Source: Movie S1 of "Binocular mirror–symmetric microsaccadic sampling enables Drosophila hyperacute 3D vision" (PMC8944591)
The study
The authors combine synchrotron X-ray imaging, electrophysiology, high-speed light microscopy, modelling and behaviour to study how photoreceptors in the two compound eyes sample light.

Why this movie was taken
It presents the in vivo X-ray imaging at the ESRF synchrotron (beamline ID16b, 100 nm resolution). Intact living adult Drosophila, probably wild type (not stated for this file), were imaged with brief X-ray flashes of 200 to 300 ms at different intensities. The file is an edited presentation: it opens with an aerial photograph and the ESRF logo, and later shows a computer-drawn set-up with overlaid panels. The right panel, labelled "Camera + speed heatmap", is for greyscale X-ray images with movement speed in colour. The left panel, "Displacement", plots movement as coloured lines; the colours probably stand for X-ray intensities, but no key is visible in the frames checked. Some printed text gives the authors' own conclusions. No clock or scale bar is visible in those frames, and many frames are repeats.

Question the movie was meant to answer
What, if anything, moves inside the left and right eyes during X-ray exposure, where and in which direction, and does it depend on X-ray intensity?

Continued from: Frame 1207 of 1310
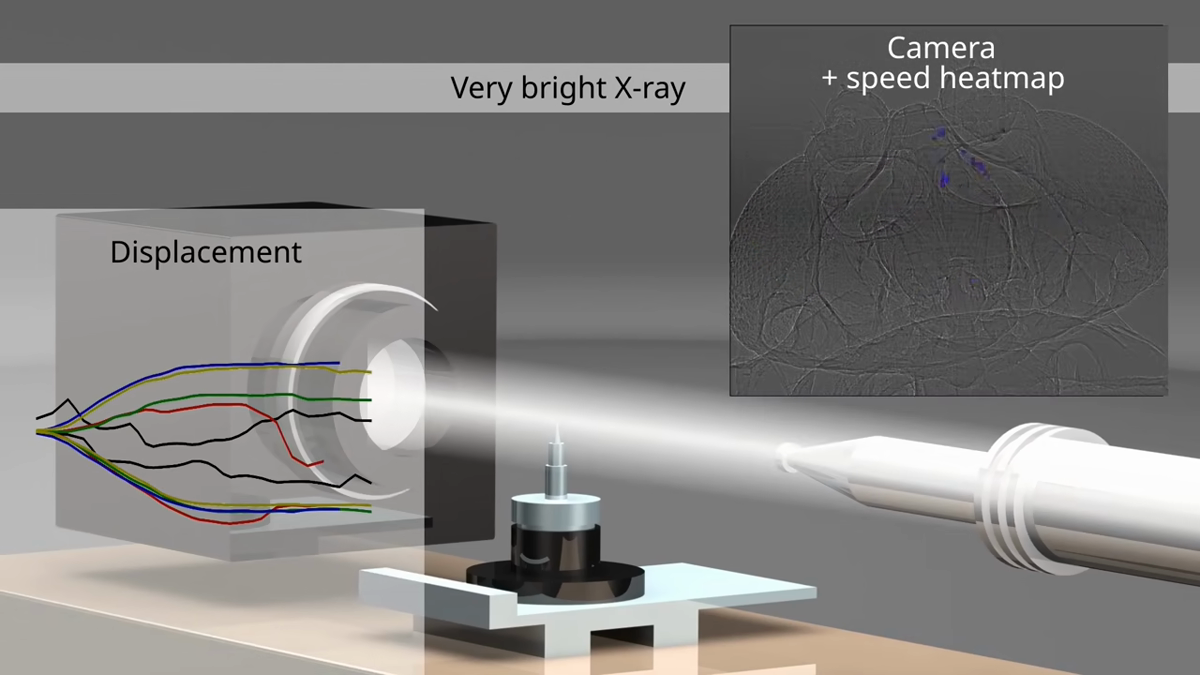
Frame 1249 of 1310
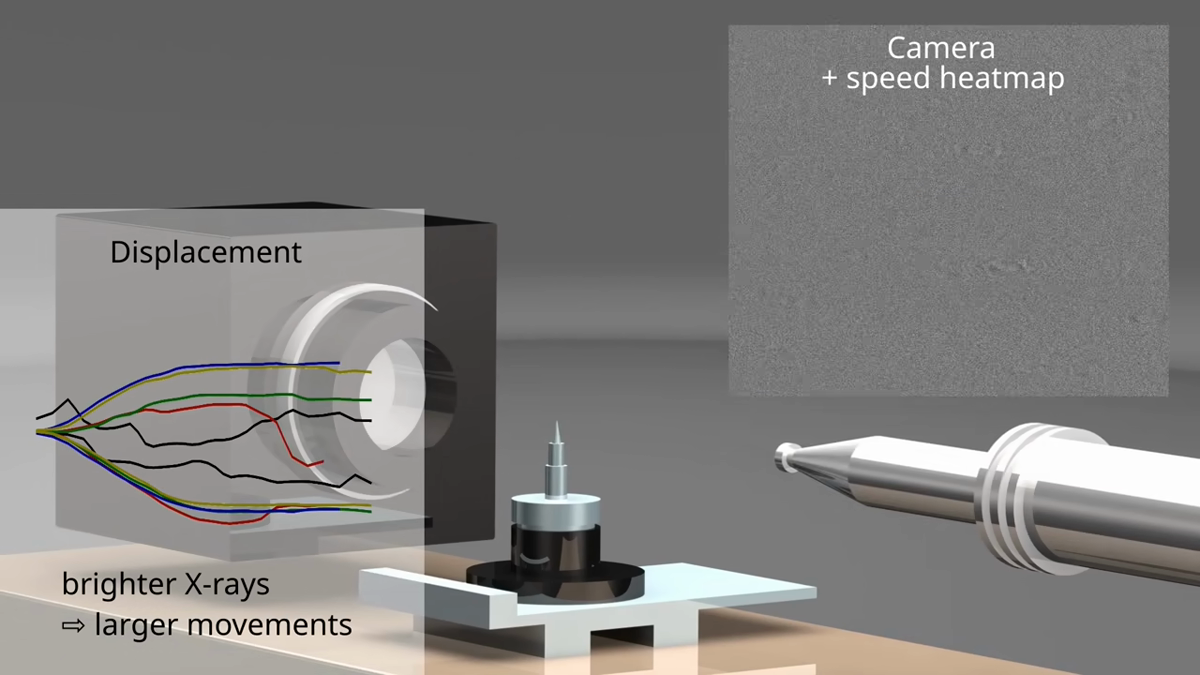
The eyes are unexposed again, and no tissue movement is being measured: the camera holds only noise, and the displacement averages are frozen. The authors now print their conclusion, "brighter X-rays ⇒ larger movements".

The five pairs of averages support this as a threshold followed by a ceiling rather than a steady climb. Very dim exposure gives no coordinated swing, dim and semi-bright give similar separations, bright gives the largest, and very bright adds nothing. One average, probably one eye, shifts by a similar distance under the four stronger beams, so the other carries most of the growth. Recruitment of more microvilli until they saturate or the tissue resists would fit. Head drift cannot explain the pattern, because the cuticle hardly moved, but one pair per intensity leaves flash-to-flash variation open.

The four stronger pairs each start from a common zero, so tissue position between flashes is lost. If the flashes followed one another in one fly, the renewed swings imply substantial dark recovery and little cumulative damage. Retinal muscle is still not excluded.

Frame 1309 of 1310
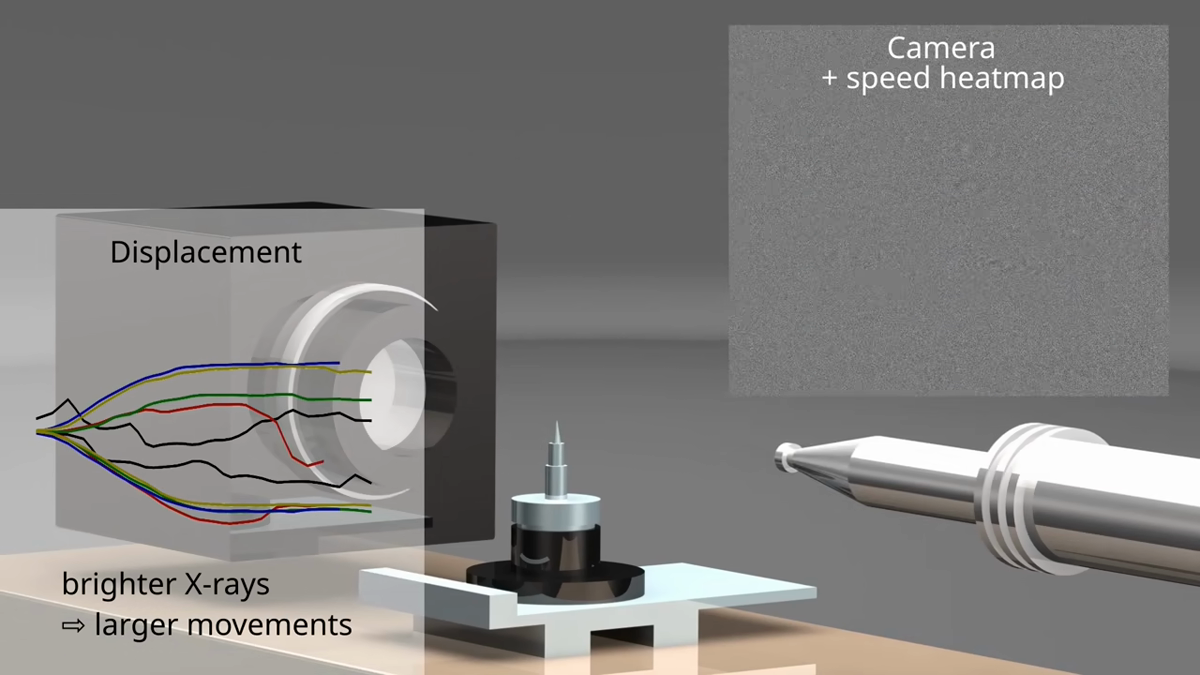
The eyes stay unexposed to the end: the camera holds only noise, the displacement averages remain frozen, and the photoreceptors' recovery in the dark is never seen.

The living fly therefore leaves a partial answer. Tissue in the two eyes moves early in opposite directions and, under the three brightest beams, holds its shift. The traces carry no labelled direction or distance, but the X-ray images supply the direction: inner eye tissue moves outward and forward and, where the view is clearest, turns toward the midline at the front, while the cuticle stays still. This supports the drawn back-to-front sweep, although not a simple slide toward the midline. Rhabdomeres were not resolved, so movement of the light-sampling tips is inferred.

An early rise and hold suits phototransduction-driven contraction better than heating. In a companion movie from the same study, X-ray flashes evoke electrical responses in a wild-type fly that grow with intensity, so X-rays can excite the eye. In other work on head-fixed flies, muscle-driven retinal shifts were usually 10 to 100 times slower than photoreceptor contractions (PMC8894348), which favours the photoreceptors; the norpA and hdc tests proposed earlier would decide between them.

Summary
In each compound eye, photoreceptors hold rhodopsin in microvillar rhabdomeres beneath fixed lenses. In earlier work, phototransduction cleaved membrane PIP2 and contracted the cells, which can shift the patch of world each one samples (PMC8894348). The movie has no clock, so times are frame numbers. In an enlarged X-ray view (373-415, shown three times by 613), tissue inside both living eyes sweeps forward early in the exposure and then holds, while the eye rim, antennae and rear cuticle stay still and the brain between the eyes moves backward. The shift is about 0.1 to 0.3% of head width, roughly 1 to 2 micrometres in a head 0.8 mm wide. An animated model (about 364-664) shows columns swinging toward the midline on the same time course and returning in the dark; the return is a proposal, not data.

Very dim X-rays gave no coordinated swing (799-844). Under the dim beam, tissue in the two eyes moved early in opposite directions; the averages collapsed before the beam ended, probably through lost tracking (940). Under semi-bright (1024), bright (1120) and very bright beams (1207), the tissue shifted early, slowed and held. That suits phototransduction-driven contraction better than steady heating, but retinal muscle could also act. Without the beam there is no image, so dark recovery was never seen.

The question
Largely answered for where and which way, less so for what drives it. Tissue in and beside both eyes moves during exposure, in mirror image. Along the inner edge of each eye it moves outward and forward, and toward the front it turns to the midline (373-415); the same outward shift of the inner edges recurs, weakly in one eye, under the four stronger beams. The model's forward sweep is therefore supported, but the real motion is not a simple slide toward the midline. Rhabdomeres are not resolved, so movement of the photoreceptors themselves is inferred. A companion movie of the same study records electrical responses to X-ray flashes in a wild-type fly that grow with intensity, so the beam can excite the eye, and plots tissue shifts of about a quarter of a micrometre to just over one micrometre.

Intensity matters, but here not as a steady climb. Very dim exposure gives no clear swing, dim and semi-bright give similar separations, and bright and very bright give the largest, close to each other (1309). The printed "brighter X-rays ⇒ larger movements" therefore holds broadly, from one pair of averages per intensity.

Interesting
1. One average, probably one eye, shifts by a similar distance under the four stronger beams, while the other carries most of the growth (1075, 1309). Head drift is too small to explain this, because the cuticle moves no more than about a tenth as far. The eyes may differ in sensitivity, viewing angle or muscle pull. Confidence: high in the pattern, low in the cause. Test: repeat in several flies with randomised intensities and the head turned to either side.

2. The brain between the eyes moves backward as the retinas sweep forward (373-415), and thin bands running inward from both eyes move too (1207). Contracting retinas may tug or displace soft tissue inside a rigid head, or muscles may pivot each retina: a retinal muscle pull has been proposed to move its rear outward as its front moves inward (PMC10103069). Confidence: high that this tissue moves, low on why. Test: time brain against retinal onset in norpA flies, which lack phospholipase C, and in hdc flies, which lack photoreceptor histamine.

3. Eye movement nearly stops while the beam continues (1024, 1120, 1207). PIP2 breakdown and resynthesis may balance, or elastic tissue may limit the shift. Confidence: high in the plateau, low in the mechanism. Test: use longer flashes with electrical recording, and slow PIP2 resynthesis genetically.

